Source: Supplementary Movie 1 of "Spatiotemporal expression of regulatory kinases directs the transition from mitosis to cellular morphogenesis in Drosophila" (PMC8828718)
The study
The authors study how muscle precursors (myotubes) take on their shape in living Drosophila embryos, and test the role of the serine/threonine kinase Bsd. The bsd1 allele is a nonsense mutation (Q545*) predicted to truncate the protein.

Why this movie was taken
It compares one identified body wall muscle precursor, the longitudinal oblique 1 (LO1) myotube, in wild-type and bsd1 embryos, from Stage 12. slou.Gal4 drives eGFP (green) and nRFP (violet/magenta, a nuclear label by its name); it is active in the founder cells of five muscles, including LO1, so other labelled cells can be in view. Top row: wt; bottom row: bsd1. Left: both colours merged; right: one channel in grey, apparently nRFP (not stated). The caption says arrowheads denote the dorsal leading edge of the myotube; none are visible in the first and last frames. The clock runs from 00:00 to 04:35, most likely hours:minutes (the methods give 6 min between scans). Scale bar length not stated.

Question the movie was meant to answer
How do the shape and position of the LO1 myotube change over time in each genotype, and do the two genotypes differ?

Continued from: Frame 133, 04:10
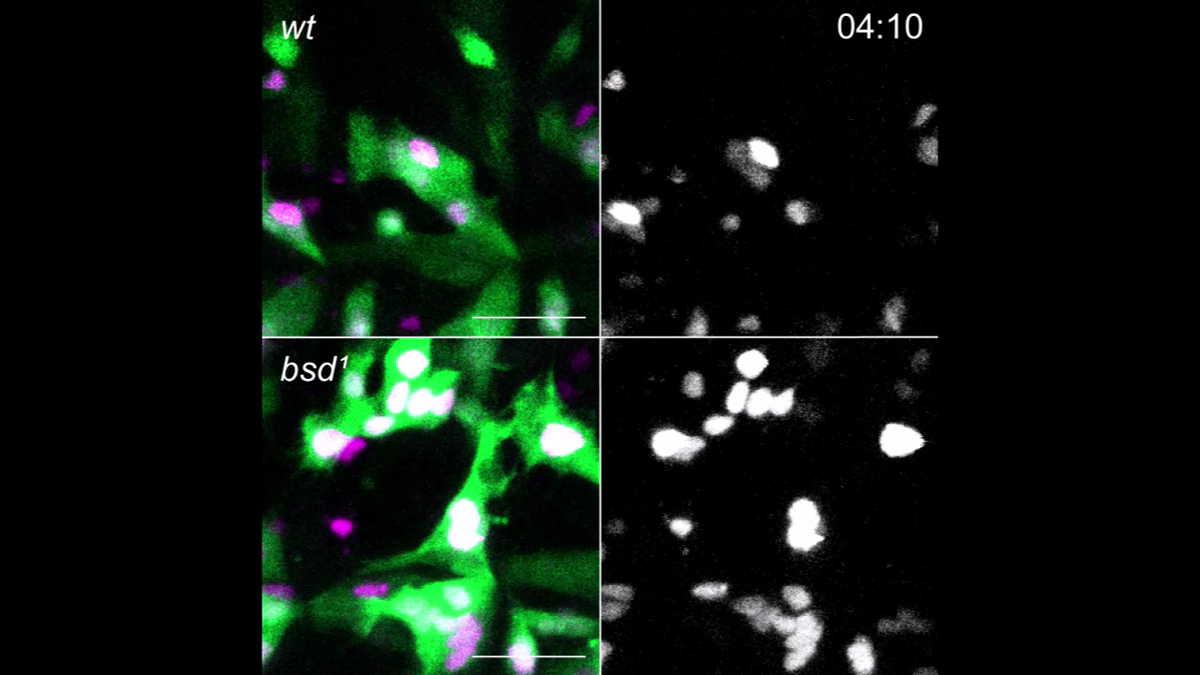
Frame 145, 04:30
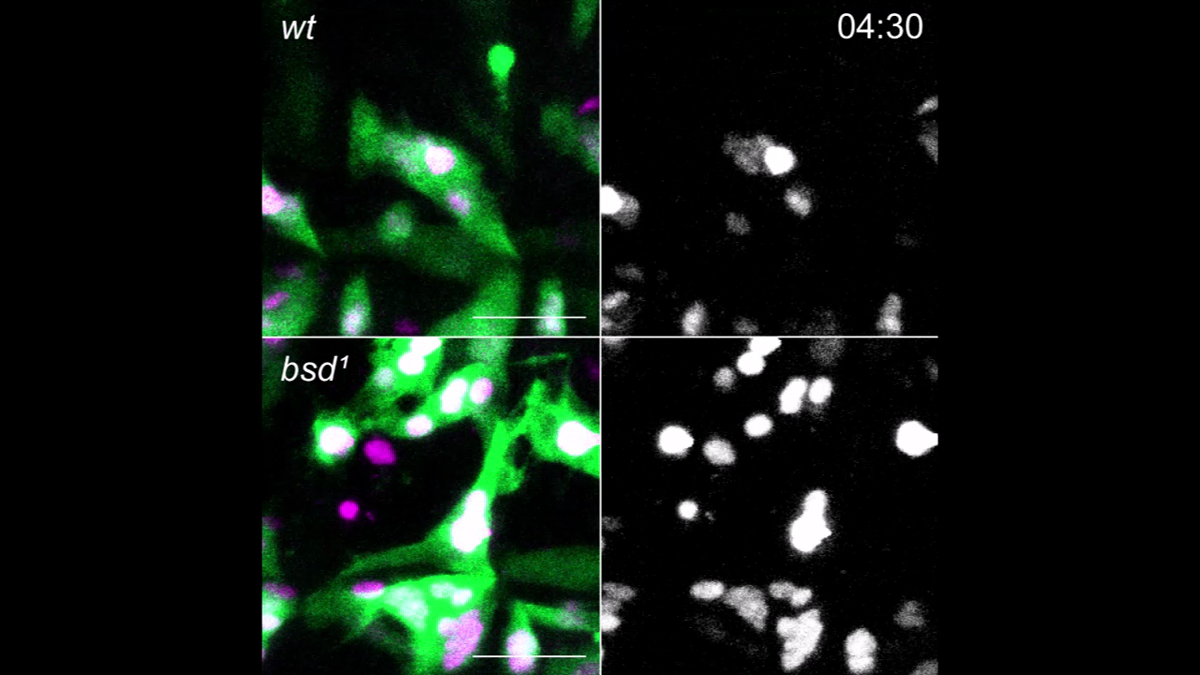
Wild-type LO1 is drawing its main nuclei together inside a tube whose tapered end is now essentially fixed. The founder nucleus rounds up and slides to nearly halfway along, and the forward nucleus moves back to meet it, so their gap shrinks from about a third to a fifth of the tube's length. The weak nuclei that lay beside and beneath the founder nucleus now trail behind it toward the broad, leading end, which has become more pointed. In the neighbouring lateral transverse myotubes, nuclei likewise cluster centrally after the tips reach their attachment sites (PMC11417883), so this convergence may be a similar step. The 04:25 wild-type image is a repeat of 04:15, so the fine order is uncertain.

In bsd1, the stack lengthens along the strand into a narrow upper and a larger lower lobe, yet its nuclei remain in contact. The lower thin process broadens, and the link to the neighbouring cell persists, so the mutant stays branched and attached rather than becoming a single tapered tube. In the separate cluster, a gap opens between two nuclear groups, suggesting its cells are resolving into distinct bodies. The bright nRFP body without eGFP rounds and detaches from the nearby cell, arguing against fusion there.

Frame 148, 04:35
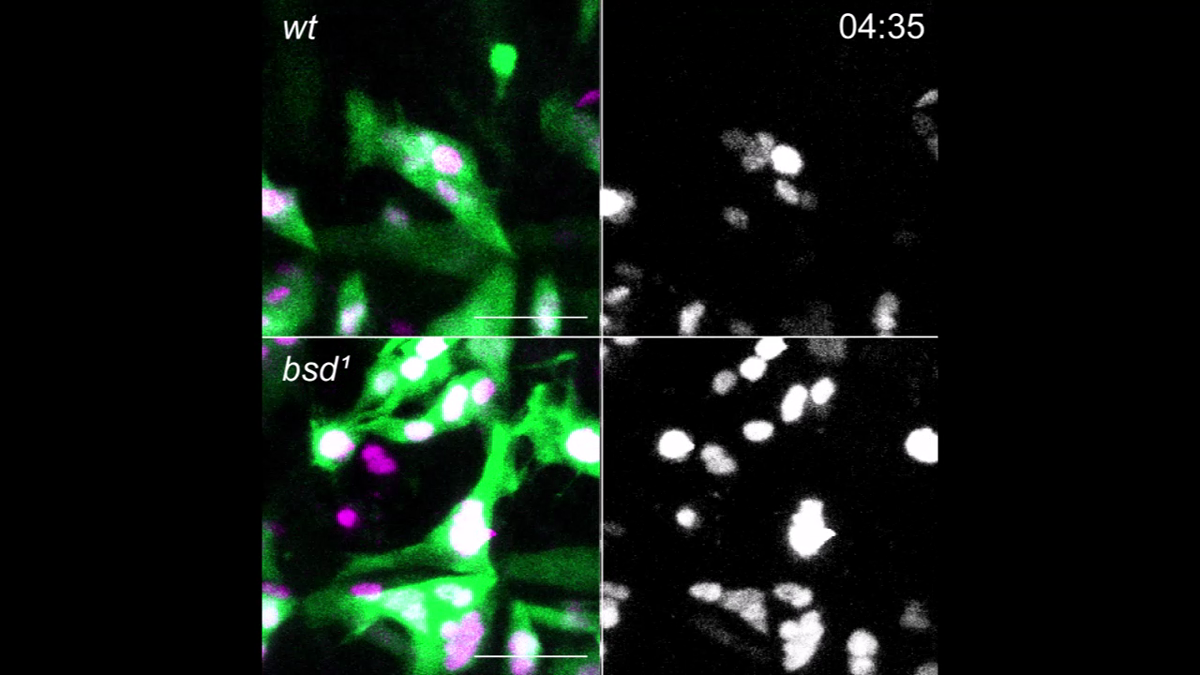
Wild-type LO1 ends the movie as a single oblique tube, tapered at one end, with its nuclei converging on the middle. The founder nucleus is now halfway along, and the forward nucleus has slipped back almost against it. The weak nRFP behind the founder nucleus resolves into about three small nuclei, and a dimmer one appears ahead of the forward nucleus, giving about six in all. That strengthens the case for several fusions, with new nuclei still importing nRFP, although some could lie in overlapping cells.

In bsd1, the nuclear stack shortens and its upper lobe merges more closely with the lower one, reversing the brief lengthening. Saturated nRFP prevents a nuclear count, so reduced fusion can't be claimed. The cell remains branched, and its link to the neighbour thins as that cell's cytoplasm becomes spikier.

Thus the mutant elongates but neither tapers cleanly nor takes the wild-type slant, and its nuclei stay packed; the wild-type nuclei are also closing up, though still individually resolved. From other work, Bsd activates Polo and directs microtubule reorganization in myotubes (PMC11417883), which could explain the shape, though this is one LO1 cell per genotype.

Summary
Each body wall muscle begins as a founder cell that must extend ends toward tendon attachment sites, gain nuclei by fusion and arrange its nuclei. At 00:00 the likely LO1 cell of each embryo has one compact nRFP nucleus and no elongated shape. Wild-type LO1 polarizes by about 01:10 and becomes an oblique tapered tube by 02:20. It has about 90% of its final length by 03:30. Its broad end, probably the dorsal-anterior leading edge, then flares while the tapered end hardly moves. Weak nRFP nuclei appear inside it, reaching about six nuclei in all by 04:35, probably through fusion with fusion-competent myoblasts, although no membrane merger was seen. The founder nucleus follows the broad end until about 03:30, then slides to mid-tube by 04:35 and nearly meets the forward nucleus, so shape settles before nuclear position.

The bsd1 cell protrudes early and draws out a strand by 01:25–01:45, but keeps side projections. Its nuclei gather into a column by 03:10 and a compact stack by 04:10. It touches a neighbouring cell by 02:20, and at 04:35 it is still branched and linked to that cell.

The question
The movie answers the question largely for shape and direction. Wild-type LO1 changes from a compact cell (00:00) to a tapered tube lying about 35–40° to the anterior–posterior axis, reaching anteriorly at its dorsal end. The bsd1 cell also elongates, so extension isn't abolished, but its strand stands steeply, near 80°, with its dorsal end tilted slightly posteriorly (04:10–04:35), assuming both embryos are mounted alike. This agrees with the authors' caption that bsd1 myotubes fail to elongate anteriorly and attach at the posterior of the segment; no tendon is marked here. The lower branches and packed nuclei also differ from wild type (03:10–04:35). Cause and nuclear number remain open: one LO1 per genotype is shown, early wild-type eGFP is faint, the start stages may differ, neighbouring cells overlap LO1, and mutant nRFP saturates. Rates are approximate: the clock advances 5 min per image although scans were 6 min apart, its jump from 02:25 to 03:00 shows no matching jump in either embryo, and two late wild-type images repeat earlier ones (04:10 and 04:25).

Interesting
First, wild-type nuclei first spread, then converge on mid-tube (03:50–04:35), each still resolvable, while mutant nuclei stay in contact from 03:10. Other work shows that Bsd activates Polo and directs microtubule reorganization in myotubes (PMC11417883), so nuclear transport along microtubules may be affected. I am fairly sure of the movement, but the mechanism is a guess. Imaging labelled microtubules with nuclei, and restoring Bsd only in muscle, would test it.

Second, the founder nucleus stays far brighter than the others through 04:35 in wild type, at the display ceiling, so the true difference is larger still. Newly added nuclei may import nRFP slowly or express slou.Gal4 later. The difference is clear, its cause is not. Photoconverting nRFP and detecting reporter transcripts would separate import from expression.

Third, wild-type LO1's tapered end meets other labelled muscles at a shared point (04:10–04:35), as control LO1 does in the paper's cytoskeleton movie. The mutant's lower end reaches a similar junction, while its strand bridges to a neighbour from about 03:30. Perhaps one end finds its attachment site and the other goes astray. Alternatively, the bridge could precede fusion: founder myotubes can fuse with each other without Bsd (PMC11417883), though no nucleus crosses here. Confidence is low because of overlap; tendon and integrin markers in three dimensions, with a photoconverted cytoplasm in one cell, would test both.

